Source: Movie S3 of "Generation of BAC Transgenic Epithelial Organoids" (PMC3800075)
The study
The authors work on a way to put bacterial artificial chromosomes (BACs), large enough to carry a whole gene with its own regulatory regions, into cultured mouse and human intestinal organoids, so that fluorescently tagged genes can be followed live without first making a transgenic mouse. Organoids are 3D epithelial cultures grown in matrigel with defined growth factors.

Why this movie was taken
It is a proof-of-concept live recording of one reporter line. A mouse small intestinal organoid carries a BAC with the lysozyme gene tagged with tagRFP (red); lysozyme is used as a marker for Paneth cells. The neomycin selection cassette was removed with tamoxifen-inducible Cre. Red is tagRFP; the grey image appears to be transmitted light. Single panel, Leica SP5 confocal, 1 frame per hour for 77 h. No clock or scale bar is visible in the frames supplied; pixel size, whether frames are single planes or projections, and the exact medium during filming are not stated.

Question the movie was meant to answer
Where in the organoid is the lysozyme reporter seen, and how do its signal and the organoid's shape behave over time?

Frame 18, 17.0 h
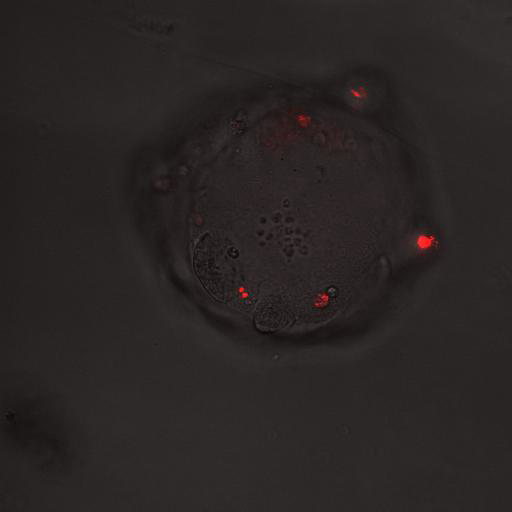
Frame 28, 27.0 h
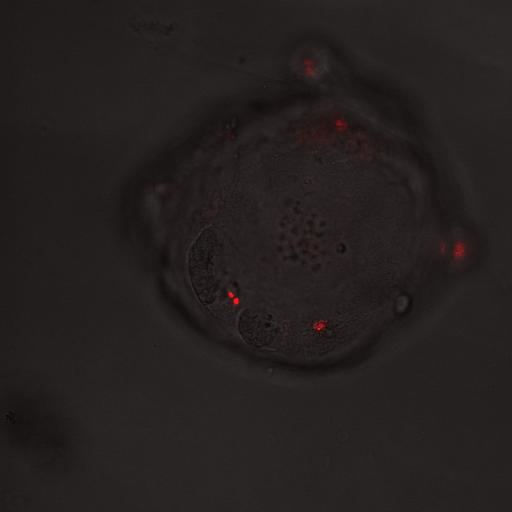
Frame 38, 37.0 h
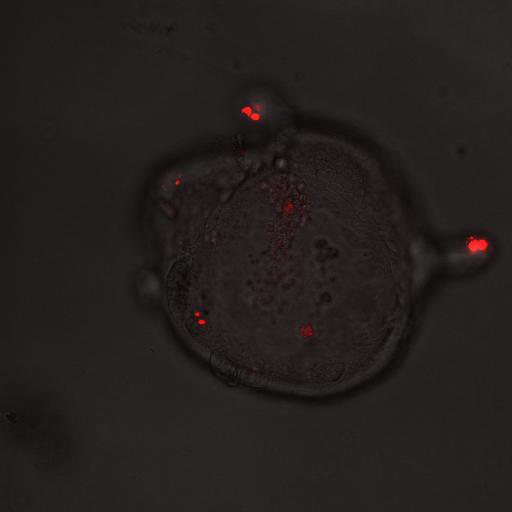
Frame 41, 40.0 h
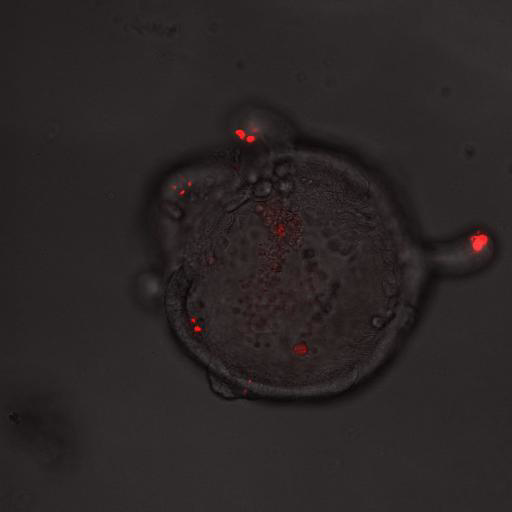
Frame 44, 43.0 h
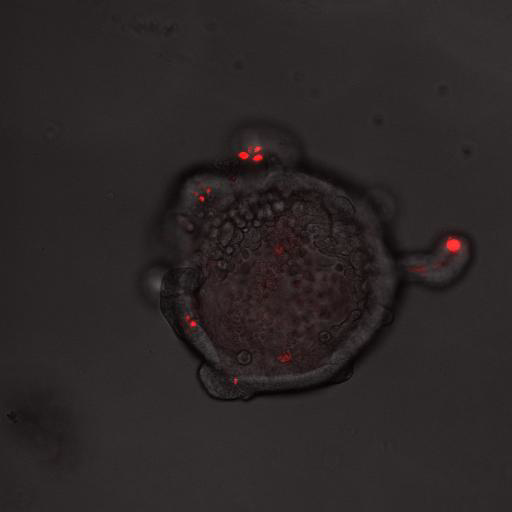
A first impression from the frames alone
Thick, finely textured wall patches mark future crypts more than a day before outgrowth, with little or no reporter inside them. Frames: by 13-17 h two outlined lens-like patches lie in the lower wall, with the small granule pair near the boundary between them rather than central in either. They persist through peak swelling. From about 37-43 h the patch regions turn into a crescent and a bulge, and by 50-52 h into the hooked bud and lower finger. Established: crypt-forming regions differ from villus-like wall in mechanics and cell shape. Inference: the wall may already be patterned into thick crypt patches while inflated, and falling lumen pressure may let them evert. Strong lysozyme expression may then come late in some founder regions. The lineage from patch to bud is likely but not traced cell by cell.

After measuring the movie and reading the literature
Crypt patches already visible in the swollen organoid
In one swollen mouse gut organoid, two outlined patches of wall (2 of 2 followed) persist for about 30 hours and then become crypt-like buds as the sac shrinks, but cells with the Paneth-cell reporter lie at the edge of both patches before they bud.

Intestinal organoids swell as thin-walled sacs, then shrink and bud crypts. Were the crypt sites already marked in the swollen sac, and did they then lack the lysozyme reporter?

What could not be shown comes first. Automatic tracking did not confirm the lineage, and patch texture overlaps with that of nearby wall. Thickness is visible only late, in profile, and the focal level shifts during the transition. No stem-cell marker or depth information exists.

By eye, the first half still holds for 2 of 2 patches followed. Both are faint at 5-8 h, clear by 11-17 h and present at peak swelling. Hour by hour the flank patch becomes a columnar crescent and then the hooked bud; the lower patch pushes out at 38-39 h and becomes the finger. Organoid area falls 44% between 30 and 45 h, spanning the change. A third patch, lower right, probably does the same. At least four other buds were not traced to patches.

The second half needs correcting. The cores of both patches are at red baseline at the eight frames sampled from 11 to 33 h, but the edges of both are not. The granule pair, linked in every frame from 2 to 75 h, rides at the flank patch's end into the hooked bud. A dim dot beside the lower patch, linked from 29 h, goes into the finger; it is seen about ten hours before that patch bulges. What comes late is strong signal. Only the lower-right bud shows clear red after forming, and its patch had lain beside a bright cell.

Movie S1 gives partial support. Packed nuclear domains sit on the swollen sac and round into buds by about 18 h, but only 3 of 5 sites are packed from the first image, one domain splits and one site appears at about 13 h. The gap measure is biased near the silhouette and its ranges overlap with body sites. S2 cannot test it.

The paper says only that crypt bud formation can be visualised; its figures show the sequence without comment. The principle is published: bulged crypts on swollen organoids bud when the lumen shrinks; cell elongation precedes crypts and about half of crypts lack lysozyme cells. Two probably closer papers could not be opened.

Verdict: real patches, very likely pre-formed open crypts. Deflation as cause is untested: the right-hand bud grew out during swelling. 'Little or no reporter' is true of the sampled cores, not of the regions. A tidy example of known biology.

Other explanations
1. Focus or viewing angle: patches are parts of a uniform wall in focus, the crescent appears as the organoid settles into the plane. Partly true for their look; does not explain discrete outlines lasting about 30 h that lead to bud sites. About 0.1 as the whole account.
2. Adhering debris, dead cells or folds. Against: they ride with the wall and become columnar epithelium with a lumen. About 0.03.
3. Buds arise from neighbouring wall. Against: hourly positions and red landmarks. For: automatic tracking could not exclude it. About 0.07.
4. Paneth cells first: a reporter cell seeds each patch. For: the pair beside P1 is detectable from 2 h, before P1 is clearly outlined; the third patch lies beside a bright cell. Against: P2's dot is found only from 29 h, after P2 is outlined; the bright cell's track jumps 30 px at f36-37 and is lost after f45. Dim or out-of-plane cells would be missed. About 0.4; compatible with the best explanation.
5. Delayed or weak transgene readout: tagRFP may understate lysozyme; no immunostain. Not excluded.

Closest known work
NEAREST OPENED: PMC11999871 (Nat Phys 2025). Same: crypt and villus regions are distinct on a swollen organoid, bulged crypts bud when lumen volume falls, and lumen reduction is required; it notes that earlier crypt fate specification is asynchronous. Differs: theory and mechanics, Lyz stained on fixed samples. LEFT AS NEW: only the hourly record, in one organoid, of 2 patches with quiet cores and reporter-positive edges for hours before budding.
PMC9858500 (opened): cites Hartl et al. 2019 that cell elongation and apical narrowing in the region precede crypt formation; about 49-54% of crypts contain lysozyme-positive cells. It also states the opposing view that the first Paneth cell precedes crypt formation. Fixed endpoints for lysozyme.
PMC7644937 (opened): review, apical constriction and hinge cells.
PMC4922642 (opened): crypt fission needs Paneth and Lgr5+ cells; relevant to the S1 domain that splits.
PMC12164025: abstract only, commentary on bistability.
PMC8419000 (Tallapragada 2021) and PMC6544541 (Serra 2019): tried, not in the open collection; probably closer than any of the above.

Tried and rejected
Automatic template tracking of buds and patches: failed. Texture contrast as a stand-alone detector: rejected, P1-P2 gap and right wall overlap the patches. Optical flow in S1: the lower-left site slid off the sac, left-upper read 71% gap at the first image, and body points drifted, so S1 rests mainly on the images. Following the bright red cell across f36-37: uncertain, 30 px jump with refocus. Debris and fold readings: rejected on continuity.

